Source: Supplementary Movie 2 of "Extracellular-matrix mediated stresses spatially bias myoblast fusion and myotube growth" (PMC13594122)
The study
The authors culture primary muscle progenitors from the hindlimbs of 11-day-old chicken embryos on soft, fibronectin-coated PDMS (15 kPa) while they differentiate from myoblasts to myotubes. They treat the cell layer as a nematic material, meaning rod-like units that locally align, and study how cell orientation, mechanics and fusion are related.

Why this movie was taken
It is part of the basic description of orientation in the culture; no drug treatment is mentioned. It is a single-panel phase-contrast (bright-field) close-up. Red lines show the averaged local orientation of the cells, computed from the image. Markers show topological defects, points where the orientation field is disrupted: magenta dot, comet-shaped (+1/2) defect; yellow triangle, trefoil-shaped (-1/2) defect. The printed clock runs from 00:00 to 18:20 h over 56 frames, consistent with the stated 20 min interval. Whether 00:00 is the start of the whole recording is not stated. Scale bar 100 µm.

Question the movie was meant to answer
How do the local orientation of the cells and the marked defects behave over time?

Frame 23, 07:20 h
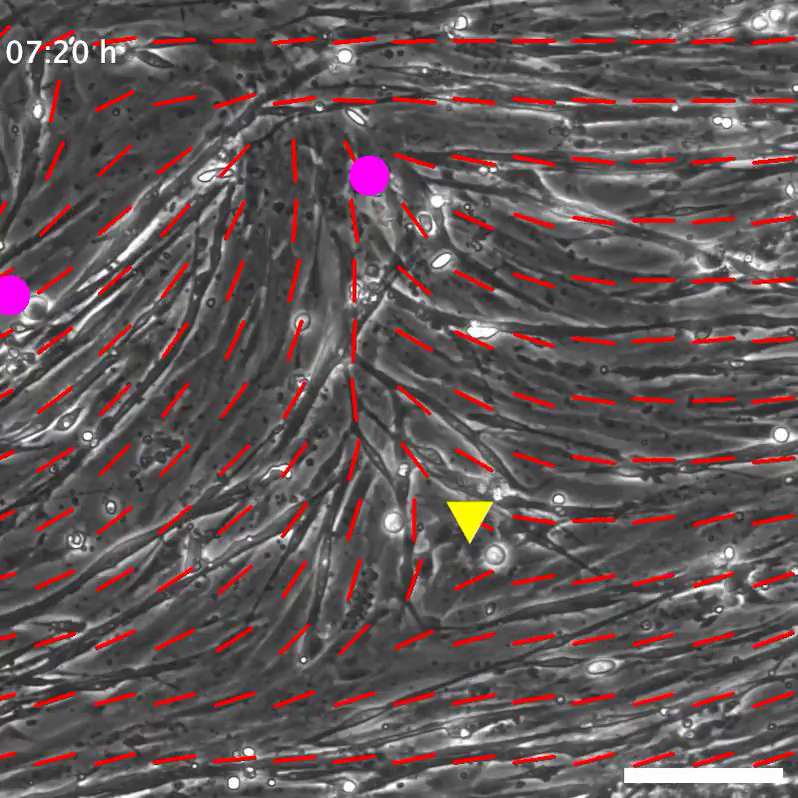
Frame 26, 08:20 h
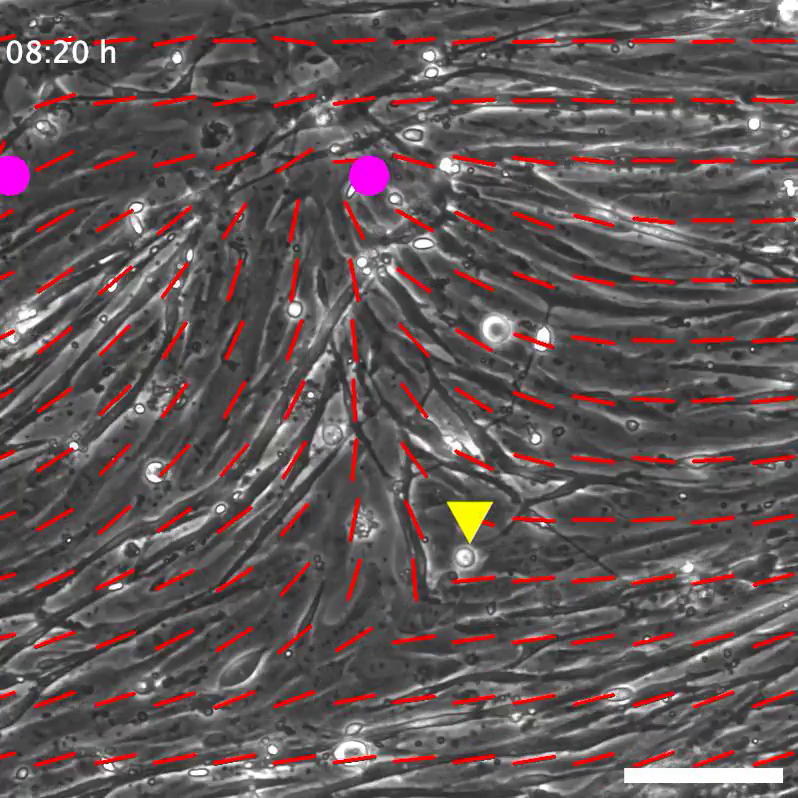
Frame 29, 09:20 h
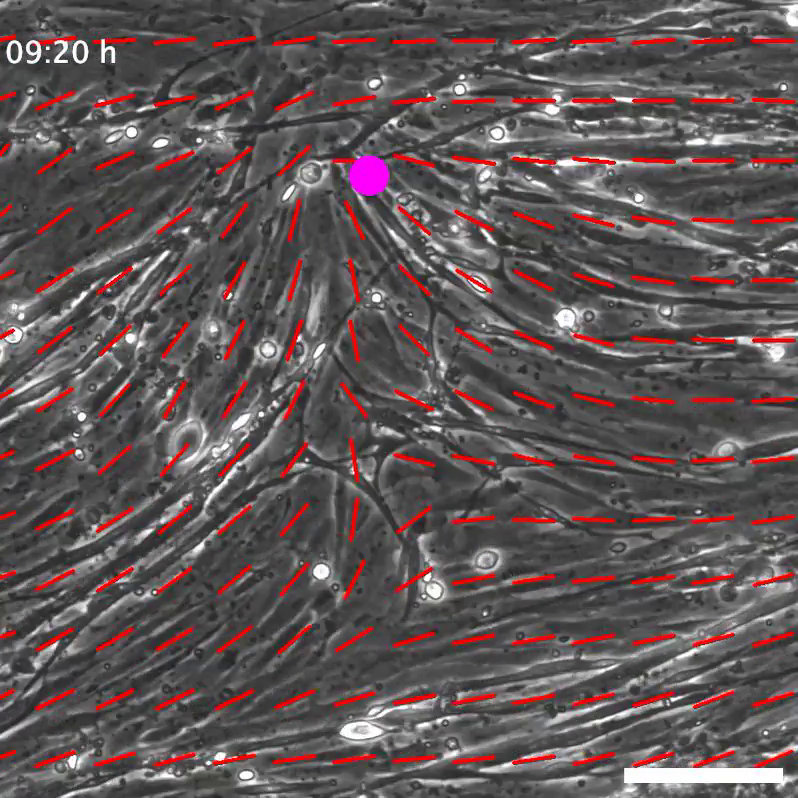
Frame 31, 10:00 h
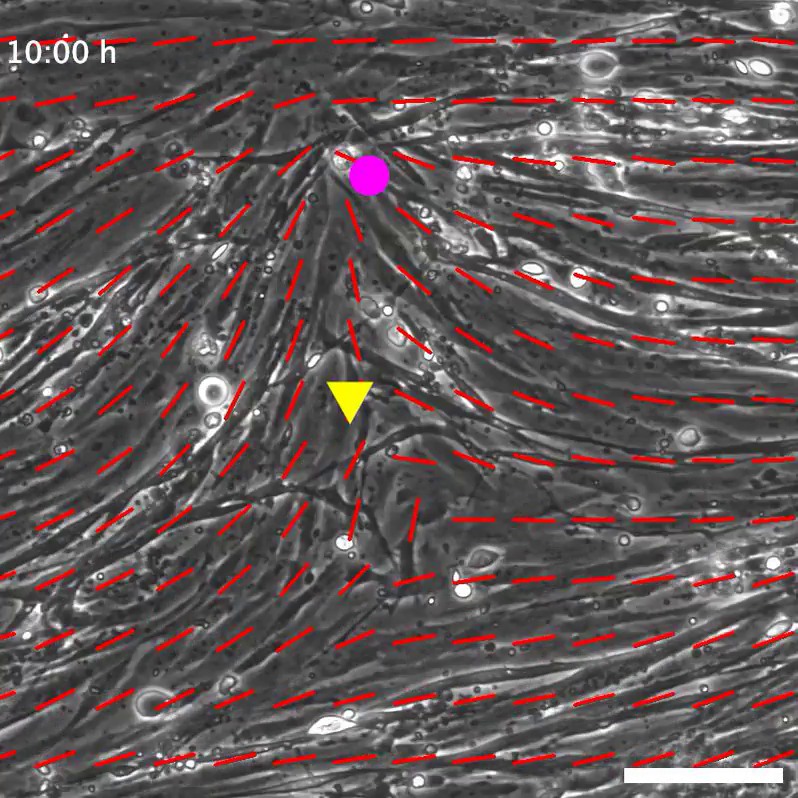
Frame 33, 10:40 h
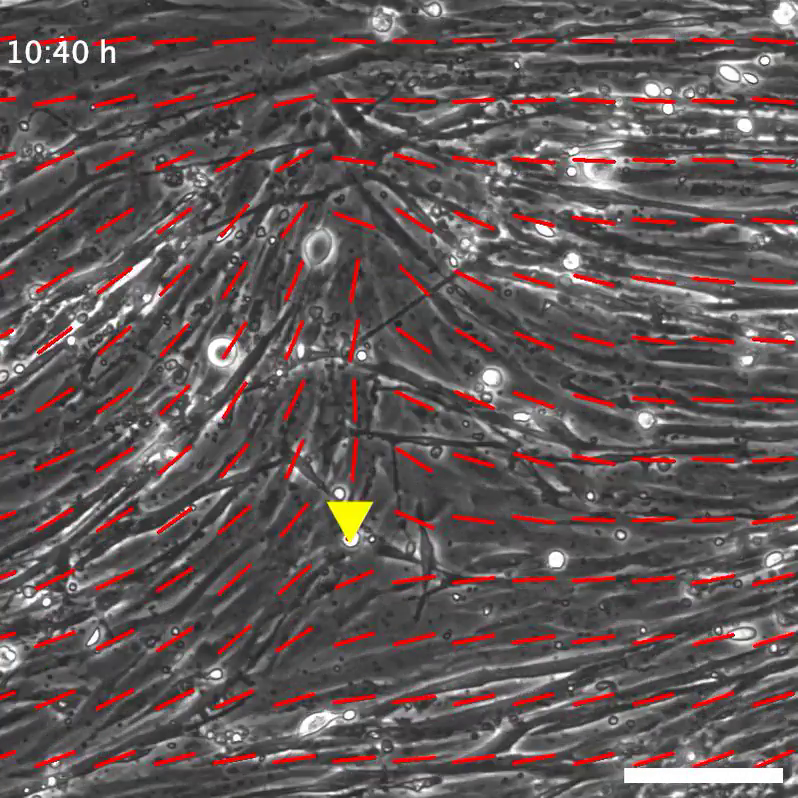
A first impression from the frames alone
Three-armed, dark cells occupy the clash of three domains, so some cells may take on the threefold geometry of the trefoil. Seen: from about 07:20, thin dark cells with Y- or T-shaped processes lie at mid-height on the midline and at the right foot (07:40, 08:40, 09:20, 10:20, 12:20). Their arms point toward different neighbouring domains, while cells within those domains are mostly bipolar. One right-foot cell loses its upright arm by 14:20, after the foot clash has gone. Inference: conflicting contact cues may stabilise three protrusions where no single axis wins, making cell shape a local copy of the defect. Such cells could hold the trefoil in place, or relay one domain's slant into another. Alternatives: they are a different cell type from the primary hindlimb culture (fibroblast, Schwann cell or neuron), they crawl over the layer, or overlapping bipolar cells look branched in phase contrast.

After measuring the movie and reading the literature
Two three-armed figures look like several cells
Dark Y- and T-shaped figures do appear where differently oriented groups of cultured chick muscle cells meet, but the two I followed through time look like several slender cells touching or crossing, and such figures were as common beside comet defects as beside trefoils, so the movie does not show a cell copying the trefoil's shape.

What would settle this cannot be run here: no membrane label, z-stack or lineage marker exists for this movie, so how many cells make each figure, and of what kind, is judged by eye.

Where groups of aligned chick muscle cells press against each other, the first reader saw dark three-armed cells and asked whether cell shape might copy the trefoil. The figures are real: dark Y, T and X shapes stand out against large pale cells at mid-stream and at the right foot in frames 22-45.

I followed two of them, the clearest, and both (2 of 2) read as several cells. At the right foot the meeting point stays put while its parts come and go: an upright body and a cell from the left, a bright-edged body, a right-pointing spindle with its own swollen body, then a thick bar that breaks up by frames 44-46. The X of frames 25-28 parts into a spindle and a small Y. That Y, and another in frame 24, go against this reading, since they look like single branched cells. Between 20-min frames one cell could also change arms. The other figures were not followed.

The trefoil link fails where tested. Across 14 frames, the foot figure had a marked trefoil 43-55 µm away in five, but none in three and only one at 164-185 µm in four. In shuffled tiles with masked centres, a dark junction occurred in 10/16 trefoil, 10/16 comet and 3/16 distant tiles. This supports the reader's view that the figures gather where directions clash, but at either defect kind. The tiles repeat a few sites, masking was imperfect, and one distant positive is the foot junction itself. An automatic detector found 2 of 11 visible junctions and is not relied on.

The likeliest account is slender cells touching and crossing; that some lie above the sheet is inferred. Residual fibroblasts are the main rival: they were depleted by pre-plating, and chick muscle cultures hold triangular or pleomorphic fibroblasts beside bipolar myoblasts.

In the parts I read, the paper does not discuss such cells. Supplementary Fig. 3b shows one multi-armed labelled cell at a fusion focus; Fig. 1e could not be viewed. The nearest published behaviour I opened is crisscross layering of C2C12 myoblasts at stationary comets; what remains new is only the figures near trefoils too, in one movie. That some muscle cells become three-armed at any clash stays open, at about one in ten. That they copy or hold the trefoil is not supported.

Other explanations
1) Single multipolar non-muscle cells, such as residual fibroblasts (about 18%). For: pre-plating depletes but is not shown to eliminate fibroblasts; chick muscle cultures contain bipolar myoblasts and triangular or pleomorphic fibroblasts. Against: the dark figures are thin-armed. No lineage marker; neural or Schwann cells equally untested.
2) Single myogenic cells that become three-armed through conflicting contact cues at any domain clash (about 12%). For: 10/16 tiles at each defect kind against 3/16 away; single-looking Y bodies; the paper's Supplementary Fig. 3b shows a multi-armed labelled cell between differently oriented cells. Against: the two followed figures read as several cells.
3) Trefoil-specific shape that copies or holds the trefoil (about 3%). Against: trefoil and comet tiles equal (10/16 each); in 7 of 14 frames the foot figure had no trefoil marker or one more than 160 µm away.
4) Pure contrast or overlay artefact (about 2%). Against: figures persist over frames and move.

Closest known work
Nearest: PMC10019763 (opened, passages): mouse C2C12 myoblast sheets split at stationary +1/2 defects into crossed layers (14 of 15 such defects). Same: myogenic nematic sheet, differently oriented cells crossing at a persistent defect. Different: collective bilayering at comets, no Y-shaped figures, not trefoils. What is left as new is small: dark Y/T/X figures near trefoils as well as comets in chick primary cells, in one movie.
PMC8173222 (opened, passages): chick muscle cultures contain bipolar myoblasts and triangular or pleomorphic fibroblasts. Different: pectoral muscle, no defects.
PMC4847871 (opened, passages): young chick muscle cultures about half myoblasts, half mesenchymal cells; finger-shaped fibroblasts only under cytochalasin B. Different: drug-induced, no defects.
PMC10372565 and PMC12629599 (search abstracts only, not opened): fibroblasts on imposed +1/-1 defects; shape orders in epithelial cells. Neither abstract mentions three-armed cells at a -1/2 defect.

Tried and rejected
Two automatic ridge-skeleton junction detectors. The first had a wrong ridge-angle convention, visible in its own overlay. The second recovered 2 of 11 hand-picked junctions, so its junction counts are reported but not relied on; its ridge-angle output was not separately validated. Movie 1 was rejected for resolution. Arm angles against the three domain axes were not measured, because arms could not be assigned to single cells. Arm counts at the foot were read by eye. No figure beyond the two was followed through time.

